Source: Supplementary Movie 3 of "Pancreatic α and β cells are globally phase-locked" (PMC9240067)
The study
The authors hold intact, isolated mouse islets in a microfluidic chip, image calcium in single α and β cells under controlled glucose, and build a mathematical model of how the two cell types influence each other.

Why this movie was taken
It is one of several recordings of islets with different calcium patterns; the authors' label for this one, printed in the frames, is "Slow Oscillation". The islet is from a Glu-Cre+; GCaMP6f f/+; Ins2-RCaMP1.07 mouse. α cells express the calcium sensor GCaMP6f (green) and β cells the calcium sensor RCaMP1.07 (red); each is brighter when calcium rises. Only about 9% of β cells are labelled in this line, so dark areas are not necessarily empty. "10G" means 10 mM glucose. Single panel, spinning-disc confocal, 37 °C, 3 s per frame; printed clock (min:s) 00:00 to 09:57. Whether 00:00 marks the glucose switch is not stated. Scale bar 50 µm.

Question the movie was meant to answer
How does calcium in the labelled α and β cells of one islet behave over time in high glucose, and is there any relation between the two cell types?

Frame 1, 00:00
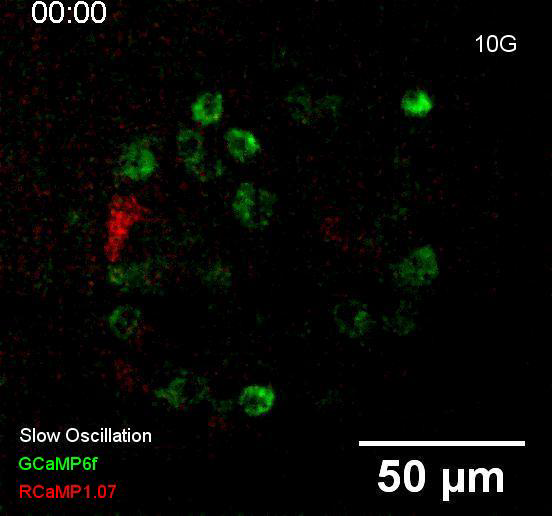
This optical section cuts through a living mouse islet, a small endocrine organ in which α cells, mostly near the rim in mice, secrete glucagon and β cells secrete insulin. In β cells, glucose metabolism raises ATP and closes K-ATP channels; the membrane depolarises and calcium enters through voltage-gated channels, triggering insulin release. Gap junctions synchronise β cells, so the sparse RCaMP1.07-labelled ones can report for many unlabelled neighbours in the dark areas. α cells also use calcium entry to drive secretion, but they are not known to be strongly coupled to one another. Signals can pass both ways: glucagon boosts β cells, while insulin and somatostatin from δ cells (not labelled here) restrain α cells. The recording asks whether the two calcium rhythms are linked at 10 mM glucose.

At this moment α cells are unequally lit: a few around the islet are bright in GCaMP6f and others barely visible, many as rings because the sensor is largely kept out of the nucleus. One β cell, or a small tight group, is clearly bright in RCaMP1.07 beside α cells, with only faint patches elsewhere. That β signal may mean raised calcium, but sensor expression also sets brightness, so one frame cannot fix the phase of any cell.

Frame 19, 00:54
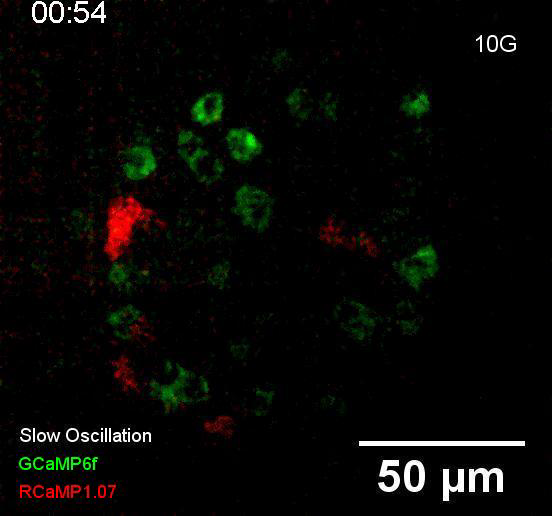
The β cells have made a shared calcium rise, and some are already past their peak. RCaMP1.07 stays low for about the first 18 s, then climbs almost together in the large bright cell or group and in faint patches elsewhere, including some roughly 70 µm away across the islet. Such a joint rise fits gap-junction coupling, with unlabelled β cells bridging the gaps. The climb over some 15-20 s and the hold at the top suggest the active phase of a slow oscillation, probably as metabolism closes K-ATP channels and calcium entry persists. The opening frame therefore caught β cells low. The flank and interior patches peak at about 00:30-00:39 and the flank ones have since lost much of their rise, while the large cell is still near its peak at 00:54, so β cells do not all turn over together.

The α cells do not move together. One near the lower rim and one at the far upper rim lose much of their GCaMP6f signal within 9 s, while another in the upper cluster flares at about 00:09 and is dim again by 00:18; many others hold steady. This suggests brief, cell-by-cell firing. Insulin or somatostatin may be restraining some α cells, but one rise cannot show that.

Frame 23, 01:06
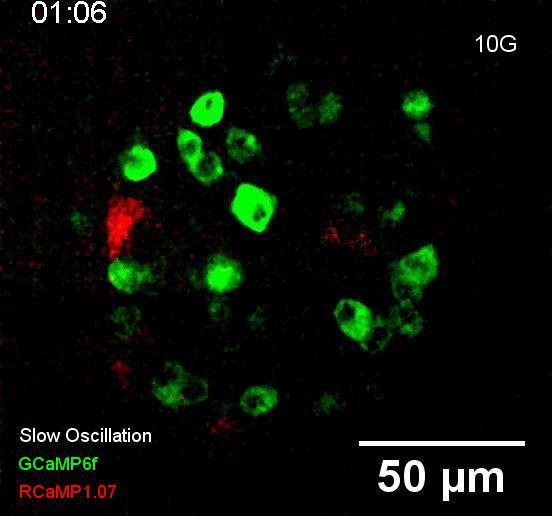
The α cells are now being released into activity together, as calcium falls across the β population. Within 12 s GCaMP6f brightens in α cells all over the islet. It starts at 00:57 in a lateral group and one lower-rim cell, then appears in another lower-rim cell at 01:00, a far upper-rim cell at 01:03 and the upper cluster and an interior cell by 01:06. Some flashes fade within 3 s while others build, so the cells share a time window but still fire individually, as expected if a common signal lifts restraint without tight electrical coupling.

The scattered RCaMP1.07 β cells are well into their decline, and the large bright one, still at its plateau at 01:00, has lost about a quarter of its rise by 01:06. The active phase is therefore ending, and at different times in different β cells: the flank patches began to fall before the first α flash, the large cell just after it. Falling somatostatin from δ cells, which are electrically coupled to β cells and restrain α cells (PMC5767697), probably disinhibits the α cells; declining insulin may contribute. This strengthens the earlier idea of restraint, but a link needs repeated cycles.

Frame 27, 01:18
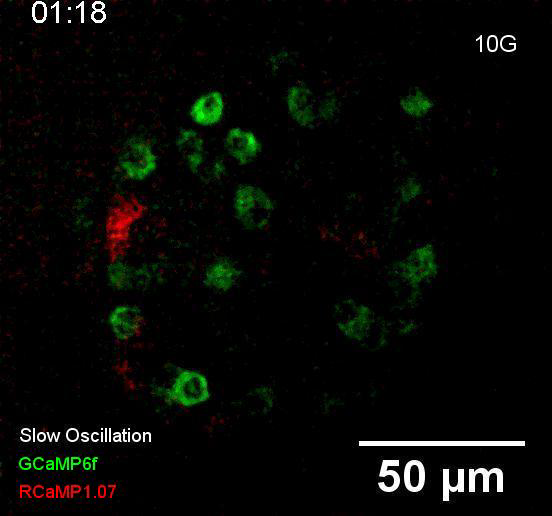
The shared α-cell burst recruits its last members and then winds down as the β active phase ends. At 01:09 GCaMP6f flares in two α cells at the upper rim and brightens in a small lateral chain; at 01:12 one cell of the lower flank and a late lower-rim cell light up. By then the large interior α cell and others that fired earlier are already fading, and by 01:18 most are dim, leaving mainly the late lower-rim cell bright. The touching α cells of the upper cluster peak one frame apart, which supports a shared permissive window rather than tight electrical coupling.

GCaMP6f follows calcium faster than these declines of about 6-9 s, so they probably reflect α cells reducing calcium entry while pumps clear what remains.

RCaMP1.07 in the large β cell or group falls steeply through the burst and has lost about four fifths of its rise by 01:18. The α burst thus spans the β fall. Waning β-driven somatostatin could explain why the α cells start, but not why they stop while β calcium is low. They may fire only a brief rebound as restraint lifts and then repolarise, or a separate inhibition may return; neither is measured here.

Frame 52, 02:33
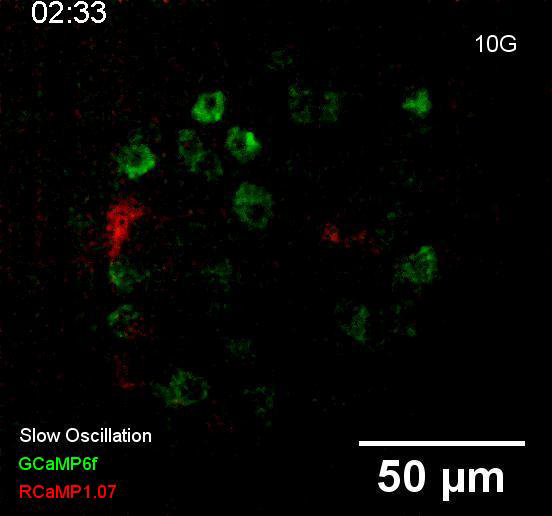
The α cells have left their shared burst and settled into a quiet phase broken by small, scattered firing. The late lower-rim cell and a small interior cell lose their GCaMP6f signal by about 01:24. One lateral α cell then flares at 01:42 and a neighbour below it weakly at 01:54. Between 01:57 and 02:18 a looser group follows: two lower-rim cells, the small interior cell (02:00 and again 02:12), an upper-cluster cell, the far upper-rim cell and two lateral cells, mostly for one or two frames each. These α cells can therefore still depolarise and admit calcium, but each event is brief and most cells of the burst take no part. From about 02:21 nearly all are quiet. The partial bout could reflect recovering excitability or incomplete inhibition; somatostatin is not measured here. The steadily bright upper cells may simply carry more sensor.

RCaMP1.07 in the large β cell or group finishes its fall by about 01:45, reaching the same level as in the opening frames, and then stays level; the faint patches across the islet are low as well. The β cells are in the low phase of their cycle, and the large cell still looks bright only because its baseline signal is high. The next joint β change should show whether another α burst follows it.

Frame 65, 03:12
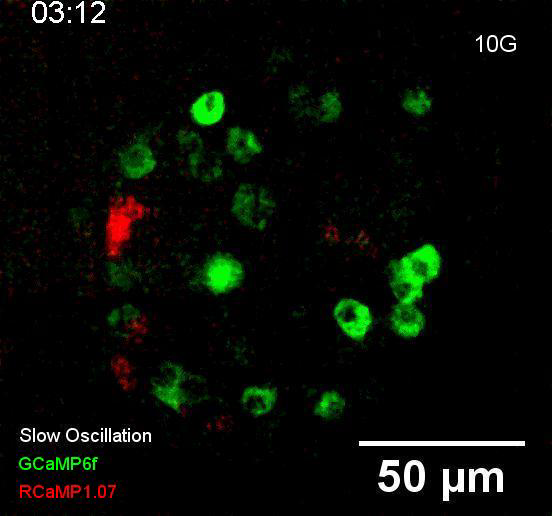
The islet has begun a second cycle: β cells made another joint calcium rise, and a wide set of α cells then fired together. RCaMP1.07 climbs from about 02:39 in the large β cell or group and in patches along the lower flank, and briefly in the interior patch across the islet, which is already dimmer by 02:54. The flank patches peak near 02:57 and are fading, while the large cell holds to about 03:09 and has only just begun to fall at 03:12. The β cells turn over in the same order as in the first cycle, with the large cell last.

α cells stay quiet through most of this rise. Then, between 03:06 and 03:12, GCaMP6f jumps in the lateral group, an interior cell, one upper-rim cell and the lower rim. Most of the upper cluster has not joined.

The bursts begin roughly 2 min 10 s apart, each about 30 s after a β rise and as the β population starts to turn down. This repeat makes chance less likely and fits α release as β-linked δ-cell somatostatin restraint wanes, though the still-bright large β cell means that every β cell need not have shut down first.

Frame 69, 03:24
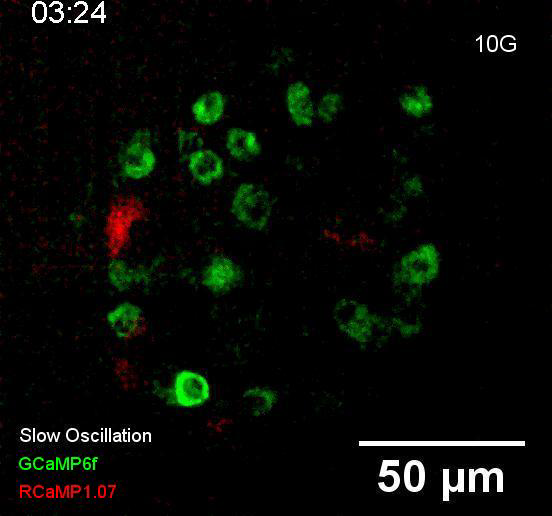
The α cells complete a second shared burst and fire in nearly the same order as in the first. As the lateral group that fired first fades, GCaMP6f jumps at 03:15 in the large interior α cell and one upper-cluster cell. By 03:18 the rest of that cluster, the upper-rim cells, the small lateral chain and one lower-flank cell have joined, and at 03:21 the other flank cell and the late lower-rim cell fire. By 03:24 most are dim, leaving that late lower-rim cell brightest.

The late stages come about 129 s after their counterparts, so each α cell seems to have its own reproducible delay. I earlier stressed individual firing; the timing is more orderly than that implied. Fixed differences in excitability or local δ-cell contact probably set each delay as somatostatin restraint wanes, though a signal spreading between cells is not excluded.

RCaMP1.07 falls throughout the burst in the large β cell or group, which has lost about two thirds of its rise by 03:24, and in the flank patches; the interior patch was already low. The burst thus again runs through the β fall rather than only its start.

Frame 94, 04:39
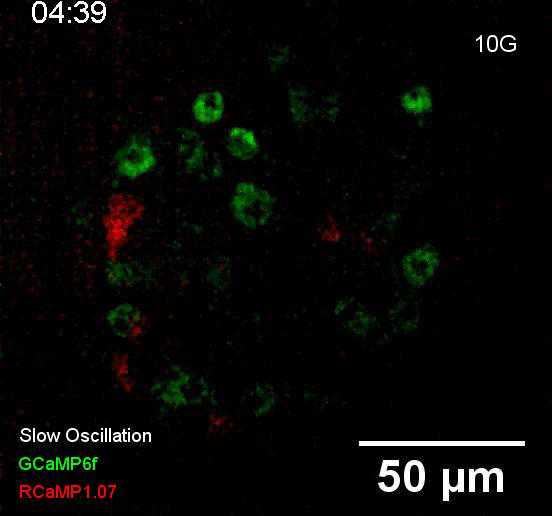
The α cells have fallen back into a quiet phase while β-cell calcium goes through its low phase. By 03:36 GCaMP6f has dropped in the late lower-rim cell, the small interior cell, the upper-rim pair and one upper-cluster cell. Only partial firing follows: one upper-cluster cell weakly at 03:48, the upper lateral cell strongly at 03:57, then at 04:06 the small interior cell, an upper-cluster cell, a lateral cell and a lower-rim cell together, with a second lower-rim cell at 04:09-04:15. The upper lateral cell and its neighbour below fire last, at 04:27. Most of the cells named also fired in the previous quiet phase, at a similar delay after the burst, so this minor bout may be a weak echo in unusually excitable α cells.

RCaMP1.07 in the large β cell or group reaches its floor by about 03:35 and stays there. By 04:39 the flank and interior patches look brighter, possibly the start of a third joint rise, which the roughly two-minute rhythm would predict about now.

The idea that α bursts simply follow waning δ restraint looks incomplete, since α cells stay mostly quiet while β calcium is low. Somatostatin may outlast β activity, or α cells may need time to recover after a burst.

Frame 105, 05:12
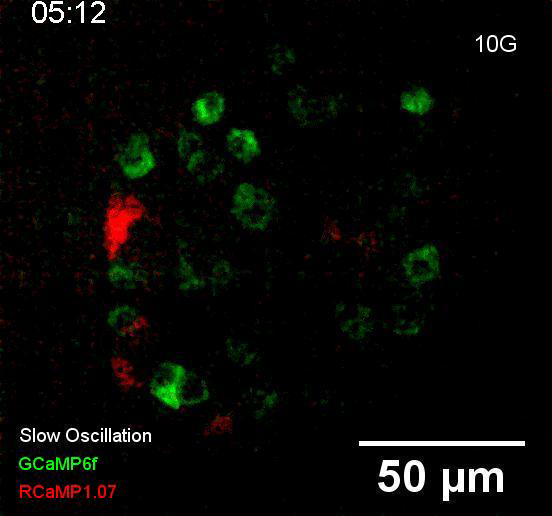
The islet has entered its third cycle: the β cells have risen together again, and the first α cell is now firing. RCaMP1.07 climbs between 04:39 and 04:51 in the large β cell or group, the flank patches and the interior patches, confirming the joint rise I called only possible. It starts about 2 min after the previous one, with most α cells quiet, so an immediately preceding α burst, and thus a fresh pulse of glucagon, is unlikely to trigger it. The β cells' own metabolic and electrical rhythm probably does.

GCaMP6f stays low or steady in most α cells until, by 05:12, one lower-rim cell flares while the cell touching it brightens much less, again arguing against tight coupling. As before, α firing begins roughly 30 s after the β rise starts, when the interior and flank patches are fading but the large β cell remains high. Somatostatin restraint may be waning locally, though a delayed excitatory signal from the β cells would give the same order. Whether this starts a third shared burst is not yet visible.

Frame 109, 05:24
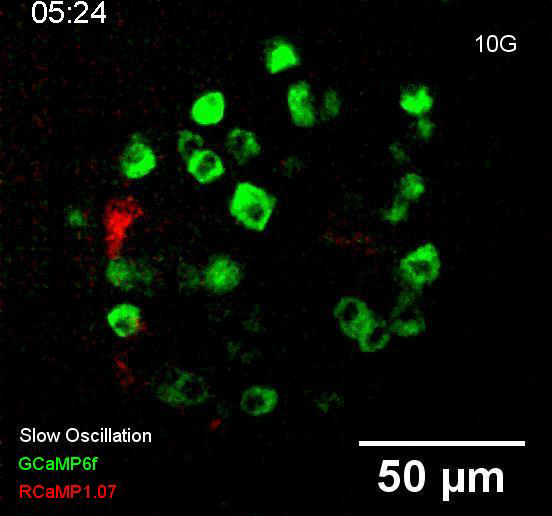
The third shared α-cell burst is now under way, so each of the three β rises seen so far has been followed by α firing. At 05:15 GCaMP6f jumps within one 3 s frame in the lateral group, a small interior cell and the lower rim. The large interior cell, an upper-cluster cell and one upper-rim cell follow at 05:18, the rest of that cluster and one lower-flank cell at 05:21, and the other flank cell, more upper-rim cells and the small lateral chain by 05:24. The lateral group is already fading.

Because cells about 60 µm apart start together, a single wave passing from cell to cell is unlikely; a signal distributed by the coupled β-δ network is more plausible. Late cells fire about 120-126 s after their last burst and the overall order again resembles the earlier two, so each cell's delay is reproducible to within a few seconds.

RCaMP1.07 has lost more than half its rise in the large β cell or group, nearly all of it since 05:15, and the flank patches fell slightly earlier. The fall of β calcium and the recruitment of α cells therefore coincide. Waning somatostatin would fit, but delayed excitation remains possible.

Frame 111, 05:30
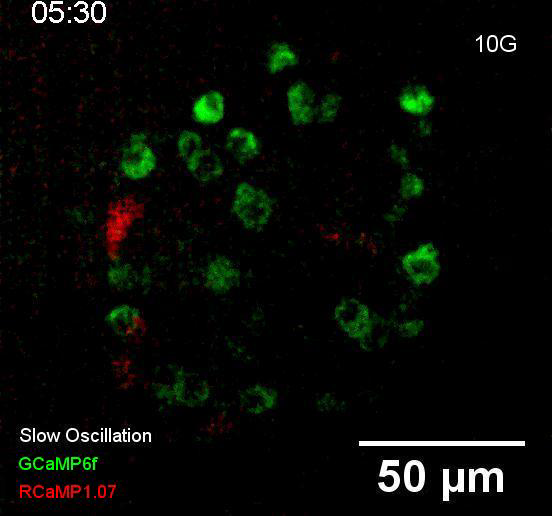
The α cells are ending their third shared burst within seconds, each on its own schedule, as the β fall finishes. By 05:27 GCaMP6f has dropped in the large interior cell, its bright upper-cluster neighbour and the lower-flank and lower-rim cells, and has begun to drop in the topmost rim cell. In that same frame an elongated upper-rim α cell reaches its peak, and it is largely dim by 05:30, while the cell touching it barely changes.

A cell peaking as its neighbours shut down argues against one simultaneous islet-wide stop signal. More likely each α cell repolarises a few seconds after it fires, or restraint returns unevenly; somatostatin could do the latter, but it is not measured here. The late lower-rim cell that outlasted the first two bursts has not fired at all in this one, so an individual α cell can skip a cycle that the rest of the population keeps.

RCaMP1.07 in the large β cell or group keeps falling and has lost nearly nine tenths of its rise by 05:30, with the other patches already low. The α shutdown therefore arrives with the end of the β fall, although this does not show that one causes the other.

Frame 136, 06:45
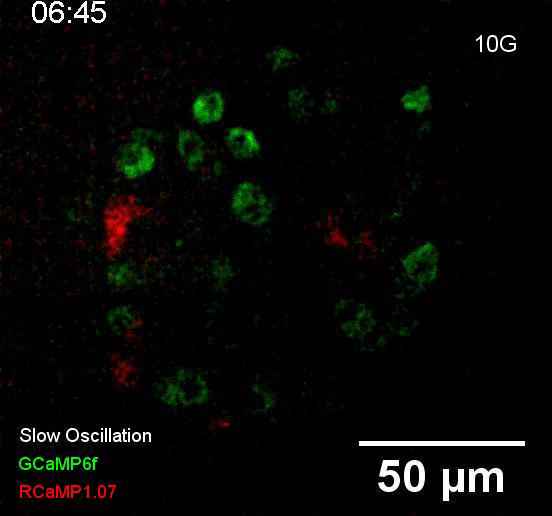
The α cells have entered a third quiet phase, again with a minor scattered bout. The elongated upper-rim cell fires a second time at 05:39, about 12 s after its burst peak; by 05:42 it, the topmost rim cell, the small lateral chain and the lower rim are dim. The upper lateral cell brightens weakly at 05:54, the small interior cell is bright at 06:03-06:06 and 06:12, another lateral cell fires at 06:06, a lower-flank cell at 06:12, and lower-rim cells at 06:18 and 06:30. The far upper-rim cell stays intensely bright from 06:12 to 06:36 and is dim by 06:45, one prolonged calcium entry of about 25 s. The interior and far upper-rim cells were still raised near 05:30, so they fire again within about a minute. My idea that α cells need time to recover therefore cannot by itself explain the two-minute gap. Persisting paracrine inhibition, or no shared excitatory drive, fits better.

RCaMP1.07 stays low or flickers in the β patches until 06:45, when the interior and flank patches and the large β cell look brighter. This may be the fourth joint rise, arriving when the two-minute rhythm predicts, but one frame cannot confirm it.

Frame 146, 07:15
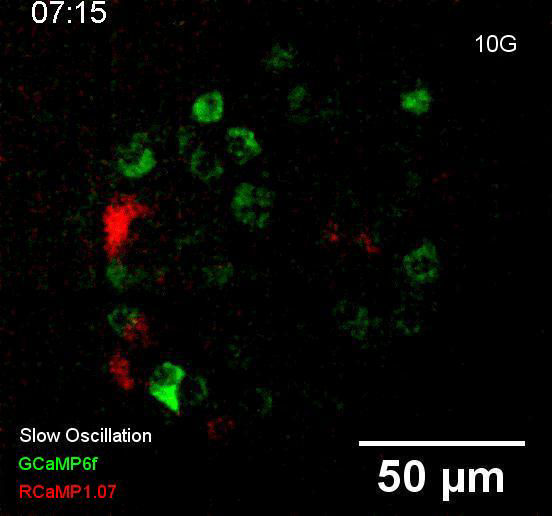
The islet has begun its fourth cycle, so the possible joint β rise at 06:45 was real. RCaMP1.07 climbs further in the large β cell or group and stays high to 07:15. The interior patches peak at about 06:57 and the flank patches at about 07:00-07:06, and both are fading by 07:15. The large cell, on the other side of the islet from the interior patches, again turns over last, as if the β active phase ends in sequence across the islet. This rise follows the previous one by about two minutes and again starts with most α cells quiet, supporting a rhythm paced by the β-cell network rather than by a fresh glucagon pulse.

The α cells stay low or steady until a lower-rim cell, dim at 07:09, is strongly lit in GCaMP6f at 07:15, while the cell touching it stays dim. Probably the same cell led at 05:12, about two minutes earlier, also about 30 s after the β rise began. It may simply have the lowest firing threshold, responding first as somatostatin restraint wanes or a delayed excitatory signal arrives. A fourth shared burst is not yet visible.

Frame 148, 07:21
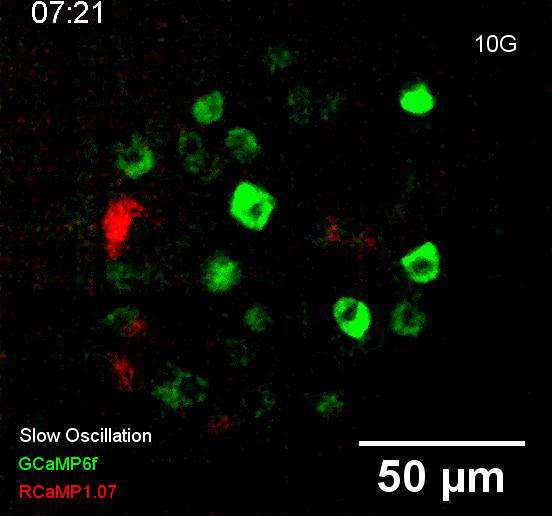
The islet has launched its fourth shared α-cell burst, so all four β rises have now been followed by one. At 07:18 GCaMP6f jumps within one frame in the three lateral α cells, a small interior cell, the far upper-rim cell and another lower-rim cell. The large interior cell follows at 07:21. The lateral group and the large interior cell are each about 123 s later than in the third burst, while most of the upper cluster has yet to join. The lower-rim cell that led at 07:15 is already dim, so α cells still fire briefly and individually within the shared window.

The lag from β rise to burst is again roughly 30 s, suggesting the α rhythm is locked to the β rhythm. RCaMP1.07 remains at its plateau in the large β cell or group, but the interior, lower-rim and flank patches have lost about half of their rise. The burst therefore begins while part of the β population is shutting down and part is not. Somatostatin release that fades with the early β cells could explain this, as could a delayed excitatory signal.

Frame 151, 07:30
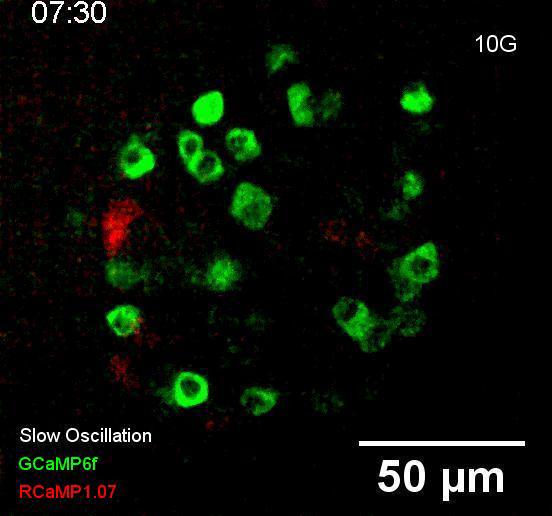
The fourth α-cell burst recruits most of its remaining members in two steps and then begins to shut down. At 07:24 GCaMP6f jumps in most of the upper cluster, the touching upper-rim pair, a lower-rim cell and second members of the lateral group. By 07:27 the topmost rim cell, the small lateral chain, both lower-flank cells and the late lower-rim cell, silent in the third burst, have joined. These late stages come about 123 s after their third-burst counterparts.

Within the cluster, one of two touching α cells lights about 3 s before the other, while a close neighbour responds only at 07:30. Local spread between that pair is possible, but differing thresholds could also explain it. By 07:30 the topmost cell has faded after roughly one frame, and the large interior cell after about 6-9 s, so each α cell probably sets its own repolarisation.

RCaMP1.07 in the large β cell or group drops abruptly from its plateau between 07:21 and 07:24, just as the main wave of α recruitment arrives, and has lost about three quarters of its rise by 07:30. This close coincidence is compatible with waning somatostatin but not proof of it.

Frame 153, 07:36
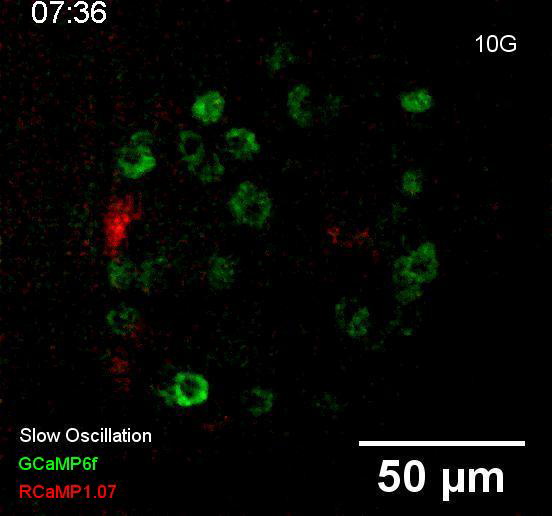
The fourth α-cell burst is collapsing, much of it within a single 3 s step. By 07:33 GCaMP6f has dropped in the touching upper-cluster pair, the large interior cell, the lower flank, part of the lateral group and one lower-rim cell, although these cells had fired at different times. Such near-simultaneous shutdown across the islet suggests a shared stop signal, so my view that each α cell sets its own repolarisation was too strong.

Individual timing remains: the small interior α cell, already lit, re-brightens at 07:33 while others dim and has faded by 07:36, when the upper lateral cell also drops. The same late lower-rim cell that outlasted the first two bursts is again the brightest, so its prolonged calcium entry recurs in each cycle in which it fires.

RCaMP1.07 in the large β cell or group is completing its fall, with nearly nine tenths of its rise gone by 07:36, and the other patches are low. The α collapse thus comes as the β active phase finishes. If β-driven somatostatin is falling too, fresh somatostatin restraint is not the natural stop signal; loss of a β-linked drive or the end of a rebound after inhibition is at least as likely.

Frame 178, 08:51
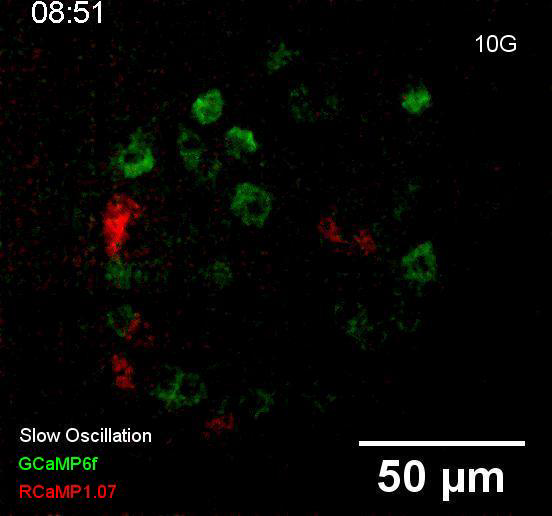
The islet has passed through a fourth α-cell quiet phase, and its β cells are now starting a fifth joint rise. From about 08:45 to 08:51 RCaMP1.07 brightens in the large β cell or group, the flank patches, a patch at the lower rim and the interior patches across the islet, all of which were low at 08:39. This comes about two minutes after the previous rise, with most α cells quiet, which again points to a rhythm paced by the coupled β cells.

In between, the late lower-rim α cell shuts down by 07:39. A minor bout follows: GCaMP6f rises in the small interior cell (08:00), its lower-rim neighbourhood (08:03), one upper-cluster cell (08:12), another lower-rim cell (08:15), a second upper-cluster cell almost as strongly as in its burst (08:18-08:27), and the upper lateral cell (08:27). In all four quiet phases such firing falls about 30-70 s after the burst peak and has ceased before the next β rise. It is therefore not random escape; these α cells seem most excitable midway through the β low phase and are restrained again, or not driven, before β calcium climbs. If the lock holds, α cells should burst about 30 s from now.

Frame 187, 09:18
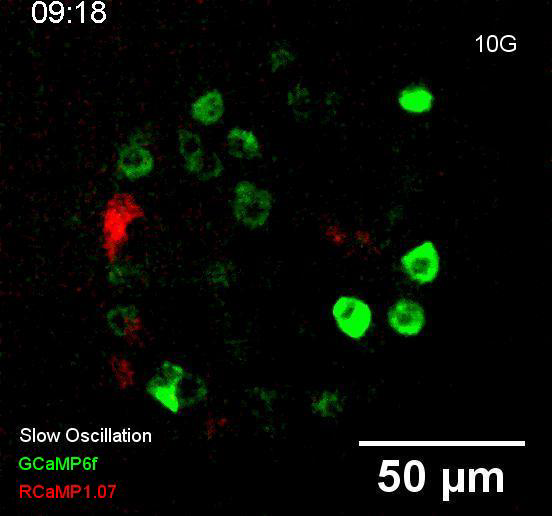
The islet has launched its fifth shared α-cell burst, as predicted from the β rise, so all five β rises have been followed by one. α cells are still low or steady at 09:12. The upper lateral cell lights at 09:15, and by 09:18 GCaMP6f is intense in the three lateral cells and the far upper-rim cell, and in one lower-rim cell whose touching neighbour stays dim. The lateral group fires about two minutes after its fourth burst, while the upper cluster and large interior cell have not joined, as at this stage before.

The lower-rim cell is probably the earlier leader, but this time the upper lateral cell fires a frame before it. Its "lowest threshold" is therefore not a firm ranking.

RCaMP1.07 peaks in the interior patches around 08:54 and in the flank near 09:00, and both have faded by 09:18, while the large β cell or group stays high. α firing thus begins as part of the β population declines. That fits waning somatostatin restraint, but five locked cycles show coupling, not its messenger; delayed excitation remains possible.

